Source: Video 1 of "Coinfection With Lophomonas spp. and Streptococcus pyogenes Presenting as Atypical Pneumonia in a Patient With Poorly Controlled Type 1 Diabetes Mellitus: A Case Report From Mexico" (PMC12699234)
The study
The authors describe a 28-year-old woman in Mexico with poorly controlled type 1 diabetes, admitted to hospital with pleural effusions and lung consolidations. Broad-spectrum antibiotics (meropenem and vancomycin) brought no improvement, and initial stains and cultures of pleural fluid were negative, so her airways were sampled to look for a cause.

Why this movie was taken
It is a direct microscopic examination of material from the patient, bronchial secretions aspirated during flexible bronchoscopy. It is a single panel in near-greyscale transmitted light; no stain, fluorescent marker or label is mentioned for this preparation. There is no printed clock or scale bar, and magnification, frame interval and real duration are not stated. The paper does not identify the individual objects in the field, and no control sample is described.

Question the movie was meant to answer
What cells or organisms are present in the fresh bronchial secretions, what do they look like, and do any of them or their parts move?

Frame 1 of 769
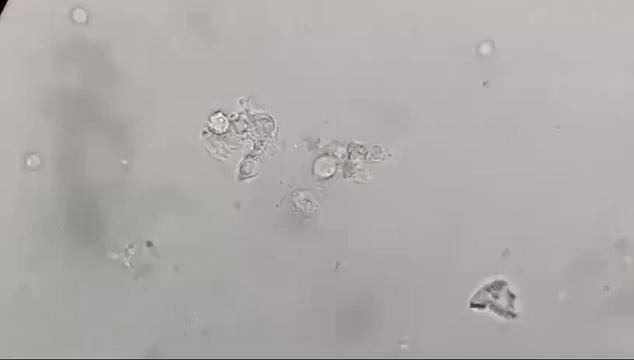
The sample is a drop of living airway lining fluid, lifted by bronchoscope from an infected, consolidated lung. Such fluid normally carries mucus, macrophages, shed epithelial cells and, during inflammation, many neutrophils. Columnar ciliated cells line the bronchi, and dynein motors bend their apical cilia to sweep mucus toward the throat; a detached cell or ciliary tuft can keep beating for a while. Poorly controlled diabetes weakens neutrophil and macrophage killing, so bacteria, fungi or, rarely, protozoa could also be present, including ones that antibacterial drugs would miss. A fresh unstained mount keeps movement that fixation would abolish. Motion alone is not decisive: detached ciliary tufts can be confused with flagellated protozoa in airway samples [PMC4077114].

At this moment the cells sit in two loose clumps, with a granular, ragged cell close by. Some are round and refractile with a sharp edge, while others are flattened, vacuolated or fraying, which fits inflammatory and epithelial cells, some probably degenerating, held together by mucus. The contrast is refractive only, so I cannot name them securely. The dark, angular fragment apart from them is probably debris. Short, fine streaks lie along the larger clump's flank above its elongated cell; cilia, membrane folds or mucus would look alike here, and a single frame cannot show whether anything beats.

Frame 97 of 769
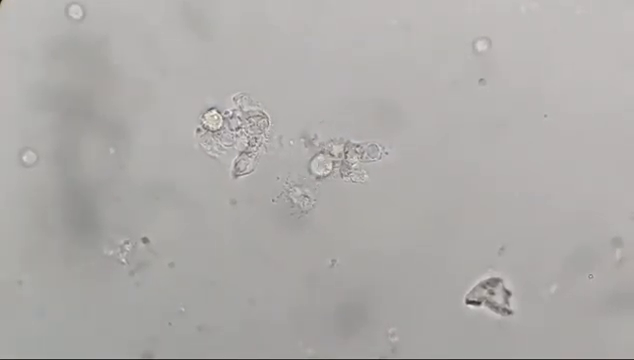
The cells are already being moved by something within the clumps. No cell leaves, but against the settled debris the larger clump rocks: it tilts about 4 degrees one way by frame 43, swings back by frame 79 and starts to tilt again. Short hairs along its flank, above the elongated cell, change posture in step. They stand out at frames 35 to 43, fold toward the elongated cell and lie flat by frame 53, then lift and fan out again around frames 69 to 75. Hairs that bend and recover like this are beating, as cilia or flagella do, and the drag they meet probably turns the clump on a mucus tether.

The smaller clump rocks faster, about once every 11 frames and nine times in this interval, and the ragged cell jiggles in the same rhythm. Its motor is not resolved, and because only alternate frames were compared, its true beat could be faster.

A few isolated particles drift the same general way past the anchored cells; the tiny ring-like one covers about half the width of a refractile cell. That fits a slow current carrying free debris. The ragged cell shows more distinct specks, but focus and compression also change, so this is not fresh lysis.

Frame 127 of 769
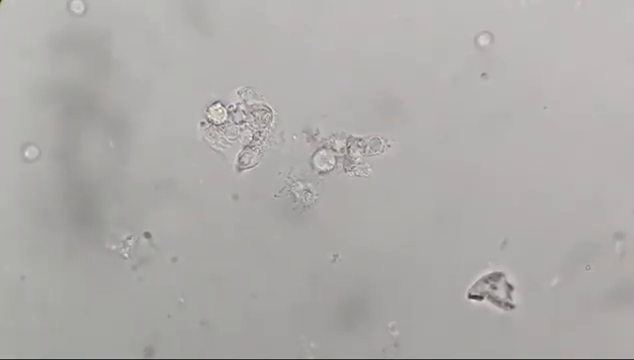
Both clumps keep rocking, each at its own pace. The larger clump tilts about 3 degrees by frame 109 and swings back by frame 127, so this pair of frames catches it in nearly the same pose. In between, its flank hairs stand out at frames 99 to 103, sweep toward the elongated cell at 107 to 111, lie flat along the cell edge at 115 to 123 and begin to lift by 127: one stroke and most of its recovery. The smaller clump rocks nearly three times, its round refractile cell shifting by about a tenth of its width, and the ragged cell moves with it. Two neighbours with different rhythms are hard to explain by one shared current, so a separate motor on or beside each clump is likely.

A few isolated specks slip slightly relative to settled material, which supports a weak fluid drift as well.

Near the small granular fragment, a dark oval body carries a faint, thread-like extension. It could suggest a flagellated cell, but body and thread keep their place and posture while the flank hairs elsewhere clearly move, so a mucus strand or debris is likelier. The ragged cell's specks show no progressive dispersal, so there is no new evidence of lysis.

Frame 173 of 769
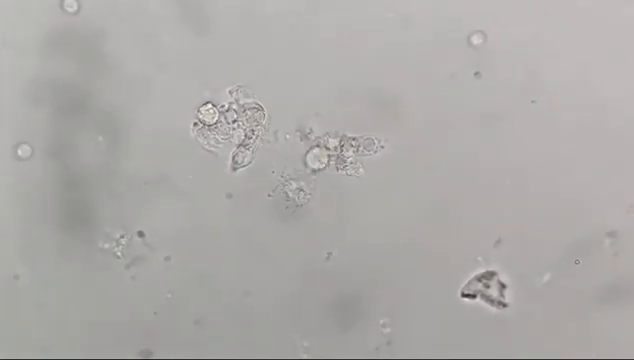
The larger clump completes another rock: it tilts one way until about frame 143, then turns back about 4 degrees by frame 169. Its flank hairs lift at frames 131 to 137, stand out at 159 to 163 and sweep down toward the elongated cell by 171, close to the moment of strongest tilt. The flank shifts opposite to the sweep, as expected if the hairs push fluid toward the elongated cell and the reaction turns the clump. That link is an inference from timing; the force itself is not measured.

The smaller clump and the ragged cell continue their faster shared rocking, about four cycles here, so neither is carried along simply with the preparation. The angular debris and other settled particles show no such rhythm, which rules out the stage or camera as its cause.

Isolated particles, including the tiny ring-like one beyond the debris, again outrun the settled material in one general direction, as passive drift in a weak current would. The dark oval body stays beside its granular fragment with the thread in much the same posture, which further weakens the flagellum reading. The ragged cell's specks stay gathered around it, so ongoing lysis is still not shown.

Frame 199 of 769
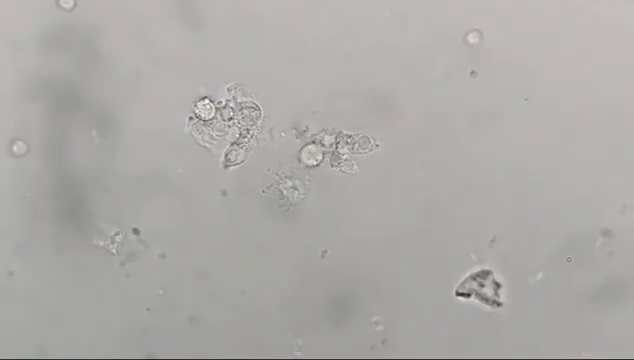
The larger clump swings back through almost 4 degrees: its elongated lower cell moves one way past the settled debris while the round refractile cell and upper fringe lag, so the cluster turns as a unit. This is the opposite half of the rock seen before. Its flank hairs lie flat against the cell edge at frames 175 to 187, lift at about 191 and stand out at 195 to 199. The clump therefore rotates back while the hairs recover, which fits a cluster on a mucus tether that is pushed by one stroke and springs back or is driven by the return stroke.

The smaller clump rocks about twice in the same time and the ragged cell moves with it, while settled debris stays still at that rhythm. The movement is therefore local to these cells.

The tiny ring-like particle again drifts a little further than the angular debris without changing direction, as passive flow would predict.

The refractile cell's interior looks more mottled, perhaps granules or vacuoles, but a focus shift could reveal these without any change in the cell.

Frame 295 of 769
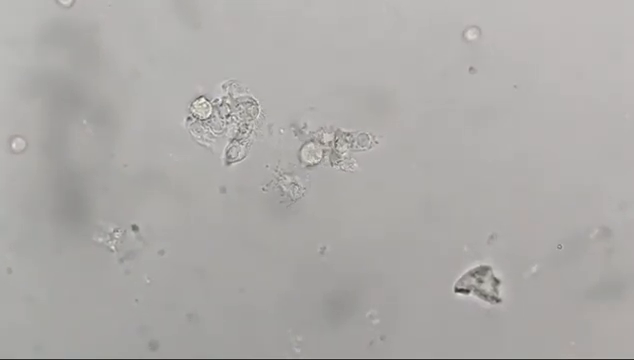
The larger clump goes through one and a half rocks while the fluid drifts past it. It tilts at about frame 233, swings back by 273 and tilts again at 295, by about 3 to 4 degrees each time; the single reversed tilt between the end frames hides this repeat. Successive tilts come about 62 frames apart, the same spacing as before, and such regularity favours beating over chance nudges from the fluid. At frame 295 the flank hairs are sweeping down toward the elongated cell. The smaller clump and the ragged cell rock about nine times together.

The tiny ring-like particle moves steadily away from the angular debris without turning or pausing, and specks on both sides of the clumps go the same general way. The slowest cover only about half the distance of the fastest. Particles at different depths in a thin, slowly flowing layer would differ like this, so passive drift remains likelier than swimming.

The smaller clump keeps its members. The refractile cell's mottling has softened, favouring a focus effect over new granules or vacuoles. The ragged cell's specks and fine projections stay clustered around it, so continuing lysis is still not demonstrated.

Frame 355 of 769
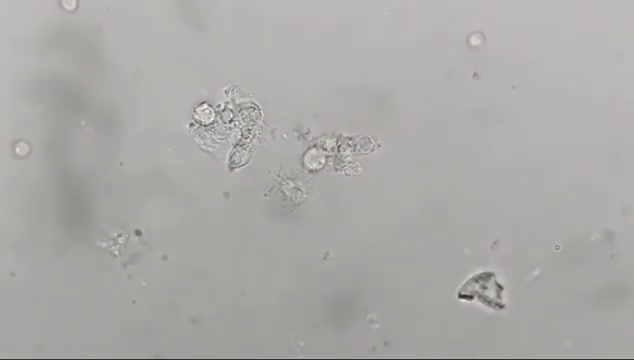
The larger clump looks still between these two frames only because it has made one full rock. It swings back by nearly 4 degrees to frame 319 and tilts again by 355. Its flank hairs show the cycle clearly: they lie flat along the cell edge at frames 303 to 307, lift at 311 to 315, stand out at 315 to 323, and, after a long bent phase, straighten at 347 and sweep toward the elongated cell by 355. They are several, short and arranged along a broad cell edge, which leans toward the cilia of an epithelial cell, although a flagellar tuft seen from the side is not excluded. The smaller clump rocks five to six times; its members stay together. Changing crispness and mottling in its cells and in the refractile cell could come from focus.

The tiny ring-like particle and other specks keep gliding in one general direction, the slowest at under half the speed of the ring. Different speeds argue against specks on the optics, and their common heading argues against independent swimmers.

The ragged cell keeps its halo of specks, with no progressive dispersal, while it jiggles in the smaller clump's rhythm.

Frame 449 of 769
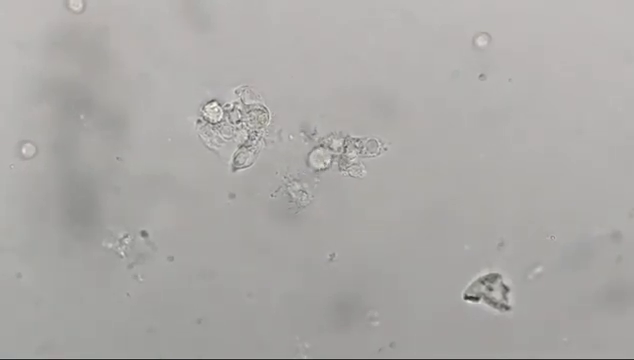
The larger clump is turning as a unit, and this is one phase of a repeated rock. Measured against the settled debris, it swings back by frame 377, tilts again by 417 and returns by 449, when its upper fringe has moved one way and its elongated lower cell the other by about 4 degrees, with no cell leaving. The flank hairs pass through two strokes: they lie flat at frames 359 to 369, lift at 375 to 379, stand out at 407 to 411, sweep down by 415 to 419, lie flat to 431 and lift again at 435 to 441. The beat and the turning share one period, about 62 frames, so the hairs probably drive the rock, with a mucus tether limiting it.

The smaller clump rocks eight to nine times with the ragged cell. Its rhythm is so different from its neighbour's that uneven flow acting on both cannot explain the two.

The specks keep a shared general heading. The ring-like particle loses its crisp rim and another speck looks doubled, which suggests a small change in depth or focus, or compression. The ragged cell shows no clear further breakdown.

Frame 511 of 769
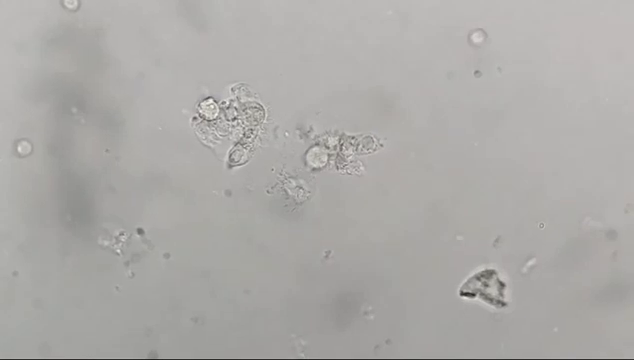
The larger clump does not rest here: it tilts by about 4 degrees to frame 481 and swings back by 511, ending close to where it began. Its flank hairs stand out at frames 455 to 473, sweep toward the elongated cell at 475 to 481, lie flat at 487 to 493, then lift and fan out at 499 to 511. One full beat therefore accompanies one full rock, and the widely fanned hairs at 505 to 511 are the clearest view so far: several separate, short processes along one curved cell edge, roughly a quarter to a third of the refractile cell's width in length.

The smaller clump rocks five to six times with the ragged cell beside it. Most of the remaining displacement comes late and is shared by the debris, so the preparation or camera also moved a little.

The tiny ring-like particle glides past the debris at a steady rate, and a separate speck far from it travels a similar path, as passive drift would predict. The ring's crisp rim returns without any change of course, which fits a small change in depth or focus. The ragged cell keeps its specks close.

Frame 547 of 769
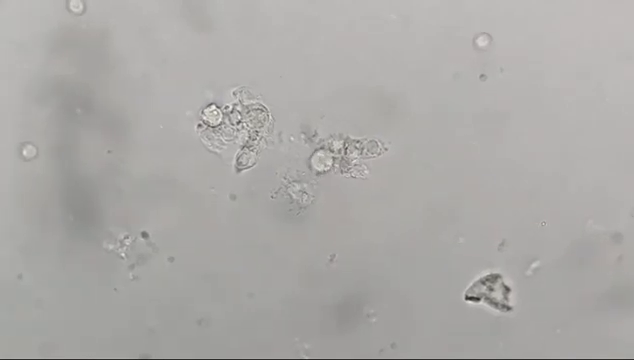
The larger clump turns again, in the opposite sense to the net tilt at frame 449. Measured against the settled debris, its upper fringe slips back with the drift of the free specks, its elongated lower cell swings the other way and the round refractile cell sinks slightly: one rotation of nearly 5 degrees, with no cell leaving. The flank hairs are fanned out until about frame 531, sweep toward the elongated cell at 535 to 543 and lie flat by 547, so the fastest turning comes with the sweep. A beating group of cilia or flagella acting against a flexible mucus tether explains this better than uneven drag, which need not follow the hairs.

The smaller clump rocks about three times in its own faster rhythm, and the ragged cell moves with it. The dark oval body beside its fragment simply follows the debris, so these movements are local to the clumps. The tiny ring-like particle keeps its steady drift. The ragged cell's centre fades while its specks sharpen but stay close, which favours a focus change over lysis.

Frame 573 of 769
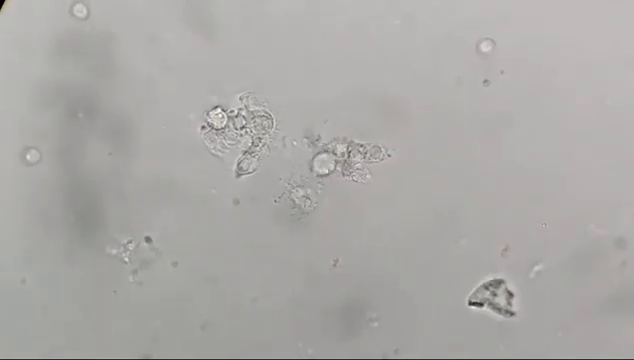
The larger clump has swung back: its elongated lower cell moves in the direction the free specks drift, while the round refractile cell rises and the opposite flank sinks. This is about 4 degrees of rotation, opposite to the last interval, and no cell leaves. Distant settled particles show no matching rotation, so a turning camera does not explain it. The flank hairs supply a visible cause: they lie flat at frames 551 to 555, lift one group after another at 559 to 565, and stand out by 567 to 573. The return swing coincides with this recovery, as a tethered cluster relaxing after the stroke, or pushed by the return stroke, would show.

The smaller clump rocks more than twice in the same interval. Bristle-like projections line the edge of its pale cell, but I cannot separate a stroke of their own from the movement of the whole clump, so its motor stays unidentified. The ragged cell moves in the same fast rhythm.

The ring-like particle keeps its steady drift past the debris. The ragged cell's centre looks sharper and its specks stay attached, so the fading at frame 547 was probably focus rather than lysis.

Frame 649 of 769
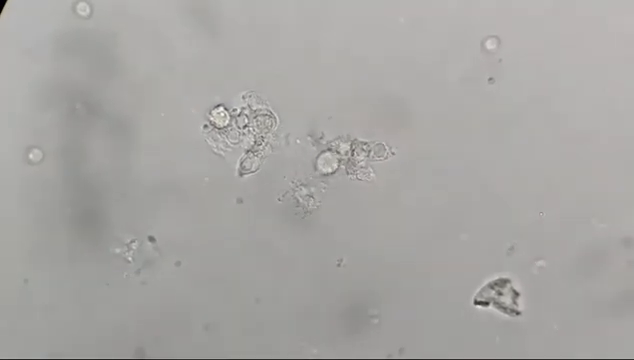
The larger clump again ends where it began, after one more full rock: it tilts by about 4 degrees to frame 607 and returns by about 645. The flank hairs are still there, though partly blurred at the end. Across the cycles so far the spacing between tilts stays within about 60 to 66 frames. Such a regular cycle is expected from a ciliary or flagellar group working against an elastic tether, not from random disturbance. The smaller clump rocks about seven times, still near 11 frames per cycle, with the ragged cell in step. The dark oval body holds its place.

Settled material moves slightly more on the side near the angular debris, and the edge of the viewing aperture shifts too, so camera movement probably explains most of this shared displacement.

The tiny ring-like particle again moves steadily past the debris, and a speck near the larger clump goes the same general way, which favours passive drift over independent swimming. The ragged cell's centre fades while its specks stay close, and the refractile cell's interior is mottled again; both fit a focus change better than fresh lysis.

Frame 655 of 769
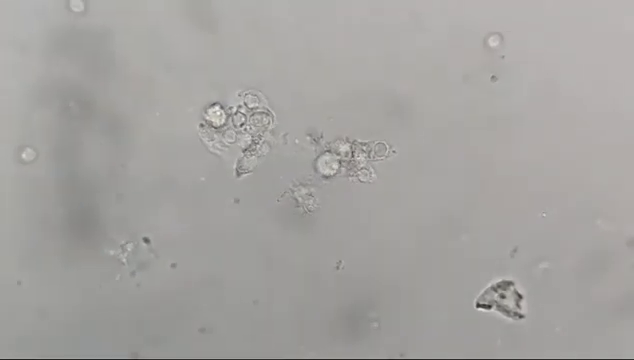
The larger clump is a three-dimensional stack of cells, and the microscope now looks into a different layer of it. Where the upper fringe looked like loose folds, a round body with a clear rim appears, with a smaller one below the refractile cell. An oval body in the same clump now shows internal granules or compartments, while the elongated lower cell loses its inner outline. The smaller clump also shows a rounder body at its lower edge. Leukocytes, rounded epithelial cells, large vacuoles or rounded protozoa could all look like this without stain.

Cells and debris spread apart almost uniformly from the centre, as refocusing would cause, so these bodies were probably revealed rather than newly formed. The interval covers only about a tenth of the larger clump's cycle and half of the smaller one's, so little rocking is expected, and the ring-like particle shows no clear extra drift. The flank hairs blur as the focus leaves their layer. Their disappearance is therefore no sign that beating has stopped.

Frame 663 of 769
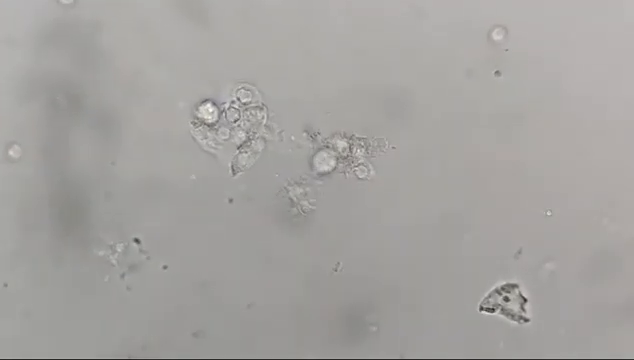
The cells show more of their internal structure as the focus keeps moving through the clumps. At the top of the larger clump, the rounded body now holds a smaller, angular ring inside a paler envelope. This could be a nucleus in a swollen cell, a vacuole or an engulfed cell. The elongated lower cell regains a smooth, tapered outline around an oval inner body, which fits a columnar epithelial cell with its nucleus. If so, its cilia would line its broad end, and the beating hairs seen earlier lie just beside that end of the clump, although I cannot trace them to this cell.

In the smaller clump, the round body at the tip fades while the lower one gains an inner ring, so they probably lie at different depths. Most displacement is outward spreading from refocusing. Beyond it, the larger clump tilts by roughly 2 degrees, in the sense and at the time its regular rock would predict, but changing borders make this uncertain. The ring-like particle shows no clear extra drift, and the ragged cell keeps its projections. The hairs are out of focus, so their beat cannot be followed here.

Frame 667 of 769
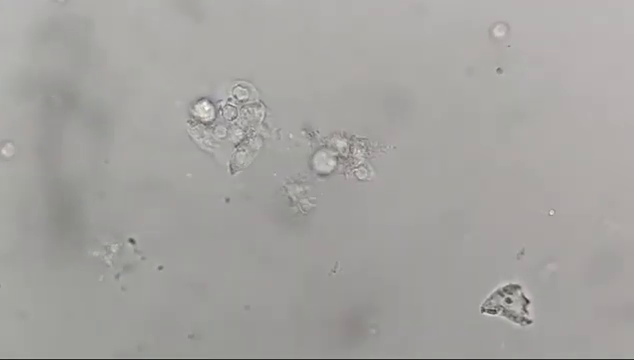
The cells are seen at a still deeper or shallower layer, and over so few frames their own movement is small. Nearly all the displacement is a further spreading from the centre, shared by clumps, debris and specks, as continued refocusing would give. The larger clump shows no secure turn beyond that spread, as expected for a small fraction of its slow rock. The ring-like particle shows no clear extra drift.

What does hold is the inner structure of the larger clump. The upper body keeps its angular ring within a paler envelope, and the elongated lower cell keeps its tapered outline and oval inner body. Persisting through this small focus change makes real compartments more likely than optical fringes, but does not separate nucleus, vacuole and engulfed cell.

In the smaller clump, the round body at the tip has faded, leaving a frayed, granular border, while its large smooth cell stays in place. The fading probably reflects depth rather than rupture. The frayed edge could be mucus, adherent debris or matted cilia, and no beating is resolved along it in this blurred layer. The ragged cell shows no further breakdown.

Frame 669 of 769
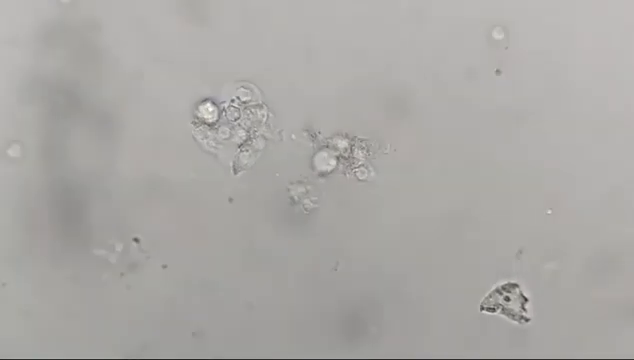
The main change is the depth at which we see the cells; two frames is too short to judge their rocking. The spreading from the centre has reversed: clumps, ragged cell, specks and debris now draw inward together, as a reversal of focus would cause. Neither clump clearly turns beyond this shared shift, and no cell leaves.

At the top of the larger clump, the rounded body now shows a wider, pale envelope around a softer inner ring. This could be a swollen cell with thin, clear cytoplasm around its nucleus or a vacuole, a membrane bleb, or an optical fringe. Because the ring lost its crispness so readily, I leaned a little too firmly on its persistence last time. The elongated lower cell keeps its taper, still compatible with a columnar epithelial cell.

The ragged cell's projections and the smaller clump's frayed edge fade together with the rims of distant free bodies, so focus explains this better than lysis. The flank hairs are also lost in the blur, so this view says nothing about their beat.

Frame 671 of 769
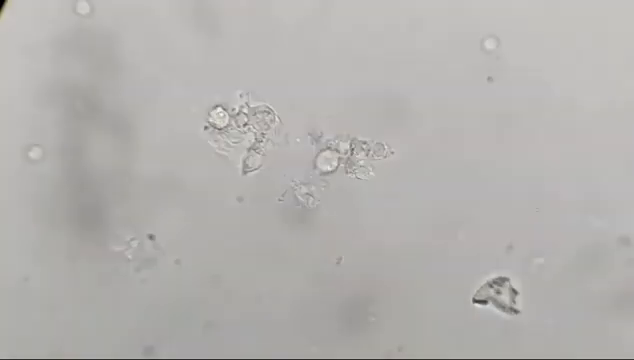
The focus moves quickly to another depth, and the clumps show different members of the same stack. The whole field draws inward together, and the ring-like particle and debris keep to that shared contraction. The larger clump has nevertheless turned while the focus was away: compared with frame 649, just before, it is tilted by about 4 degrees, the extreme of its usual rock, about 64 frames after the previous extreme at 607. The beat therefore seems to have run on through the blurred frames.

In the smaller clump, the round body at the tip is back while the lower one loses its inner ring. That return supports the earlier reading that it had faded through depth rather than rupture. In the larger clump, the upper body's pale envelope gives way to a ragged fringe with a few fine strands, and a large rounded cell with a granular interior stands out beside it. The envelope was therefore probably a deeper or shallower layer or an optical halo, and I would not keep favouring a bleb or swollen cell.

The ragged cell's fine projections reappear too, which argues against lysis. The strands on the fringe could be mucus, membrane folds or cilia, and they show no stroke of their own.

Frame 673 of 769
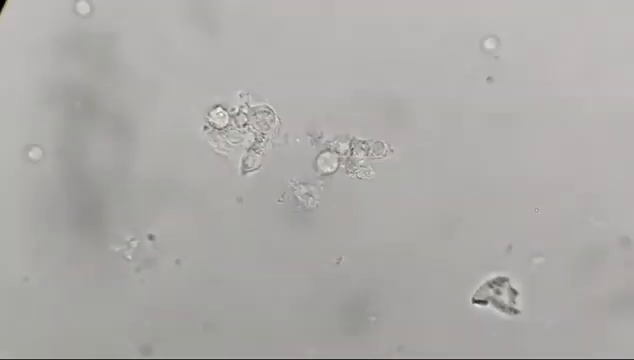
Over two frames neither clump moves far, but the flank hairs of the larger clump come back into view. They lie flat against the edge of the rounded cell, pointing toward the elongated cell: the posture that follows their sweep in earlier cycles, and the one expected when the clump is at this extreme of its rock. The fine strands above the clump hold nearly the same posture. They are a separate structure, and mucus or membrane folds are likelier than beating cilia there. Both clumps, the ragged cell and the angular debris keep their arrangement.

The large smooth cell of the smaller clump shows a more even interior within an intact rim, which fits a small focus change better than swelling or loss of contents. The tiny ring-like particle, barely visible as paired specks just before, regains a complete rim without changing place, so focus or image compression can explain such doubling.

The dark oval body stays beside its fragment with no clear whip-like movement.

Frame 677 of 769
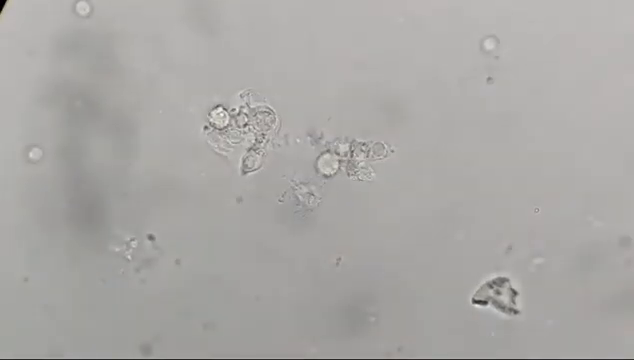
The larger clump is at the end of one tilt and just starting to swing back, with its flank hairs flattened against the rounded cell's edge; they are crisper now. Above the clump, the short strands connect to a thin arch over the upper rounded body, which could be a membrane fold, a mucus film or the edge of a pale cell. The elongated lower cell keeps its taper around a clearer oval inner body, still compatible with a columnar epithelial cell and its nucleus.

The ragged cell shows more fine, partly beaded projections, which could be frayed membrane, mucus or adherent bacteria. This added detail sharpens abruptly across both clumps and the ragged cell, so focus or a compression refresh explains it better than fresh lysis or a stroke of the hairs, whose posture changes little over four frames.

The smaller clump's large round cell regains a granular interior and uneven rim, so the evenness I noted last time was probably lost detail. The ring-like particle shows no clear drift.

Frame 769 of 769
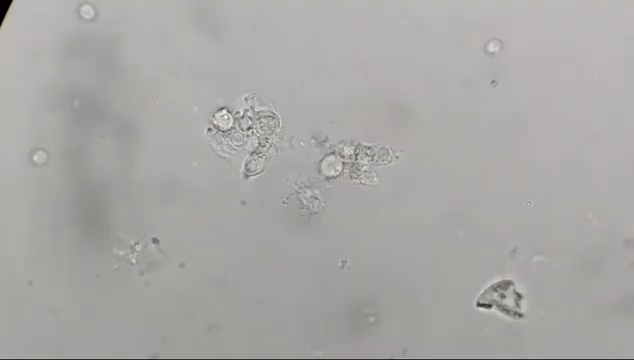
Both clumps go on rocking to the end, and the flank hairs of the larger one make another visible beat. The clump swings back by about frame 705, tilts by more than 4 degrees to about 735, and returns again. The hairs stand out as separate processes at frames 721 to 725, sweep toward the elongated cell at 729 to 733, lie flat at 739 to 745, and stand out again by 769. The smaller clump rocks about seven times, and the ragged cell moves with it. No cell leaves either clump.

The hairs therefore move by themselves, as cilia or flagella do. Several short hairs folding together along one broad cell edge, in a stroke and a recovery, lean toward a shed ciliated epithelial cell. A multiflagellate protozoan is not excluded: in Lophomonas, flagella are described as tufts at one end with irregular movement [PMC4077114], and the insertion of these hairs is not resolved. A faster, closer recording and staining for the hair bases and nucleus would be needed.

The tiny ring-like particle moves steadily away from the angular debris on its earlier heading, so passive drift remains likelier than swimming. The ragged cell's own fine projections show no separate stroke.

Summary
Bronchial secretions carry airway and inflammatory cells in mucus, which can hold them in clusters even after sampling. Here two clumps and a ragged, granular cell keep their members from frame 1 to 769, and none crawls or swims away, but they are not still. The larger clump rocks by about 4 degrees every 60 to 66 frames throughout (extremes near frames 43, 109, 233, 481, 607, 735). Short hairs on its flank beat in step: they stand out (frames 505–511), sweep toward the elongated cell (535–543), lie flat (547–555) and lift again (559–573). The hairs probably drive the rock against a mucus tether.

The smaller clump rocks about every 11 frames, and the ragged cell moves with it; their motor is not resolved. Settled debris shows neither rhythm. Free particles drift in one general direction at different speeds, so a weak current probably carries them.

Between frames 655 and 671 refocusing reveals round bodies with inner rings and a tapered cell with an oval inner body. By 677 the earlier layer is back. Lysis is never demonstrated.

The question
The movie answers part of it. The secretions contain clustered round, refractile cells, vacuolated or granular cells, and a tapered cell compatible with columnar epithelium (frames 1, 663, 667). Leukocytes, epithelial cells and protozoa cannot be named securely without stain. No branching hyphae are evident, but bacteria and yeast are not excluded.

Parts of cells do move: the flank hairs of the larger clump beat repeatedly (frames 35–75, 303–355, 721–769). Several short hairs folding together along a broad cell edge lean toward a shed ciliated epithelial cell. A multiflagellate such as Lophomonas is not excluded, because where the hairs insert is not resolved and ciliary tufts and protozoa can be confused [PMC4077114]. The frame interval is unknown, so no beat rate can be given or compared with normal cilia. Only alternate frames were compared, so the 11-frame rhythm could be a faster beat undersampled; the slow one is too regular for that to be likely.

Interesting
1. The larger clump's hairs beat and the clump turns with the same period (frames 535–573). I am confident of the beat and fairly confident that it drives the turning. High-speed, high-magnification recording with a known frame rate would give rate and waveform; blocking dynein should stop both movements, while dissolving mucus with dithiothreitol should free the clump. Trichrome staining or electron microscopy could separate a ciliated cell, with a terminal bar and basal nucleus, from a flagellate with a tuft at one end; PCR would help but needs care.

2. The smaller clump has a different, faster rhythm shared by the ragged cell (frames 301–331). A hidden ciliated or flagellated cell with a mucus strand between them, or fluid pushed from one to the other, could explain it. I am sure of the rhythm, not of its source. Focusing through the clump at high speed, or cutting the strand, would test this.

3. Round bodies within the clumps contain inner rings (frames 663, 667). They could be nuclei, vacuoles or engulfed cells; engulfment would suggest macrophages clearing dying cells. Confidence is low, because the rings change with focus. A focal series with nuclear, membrane and CD68 labels would test this.

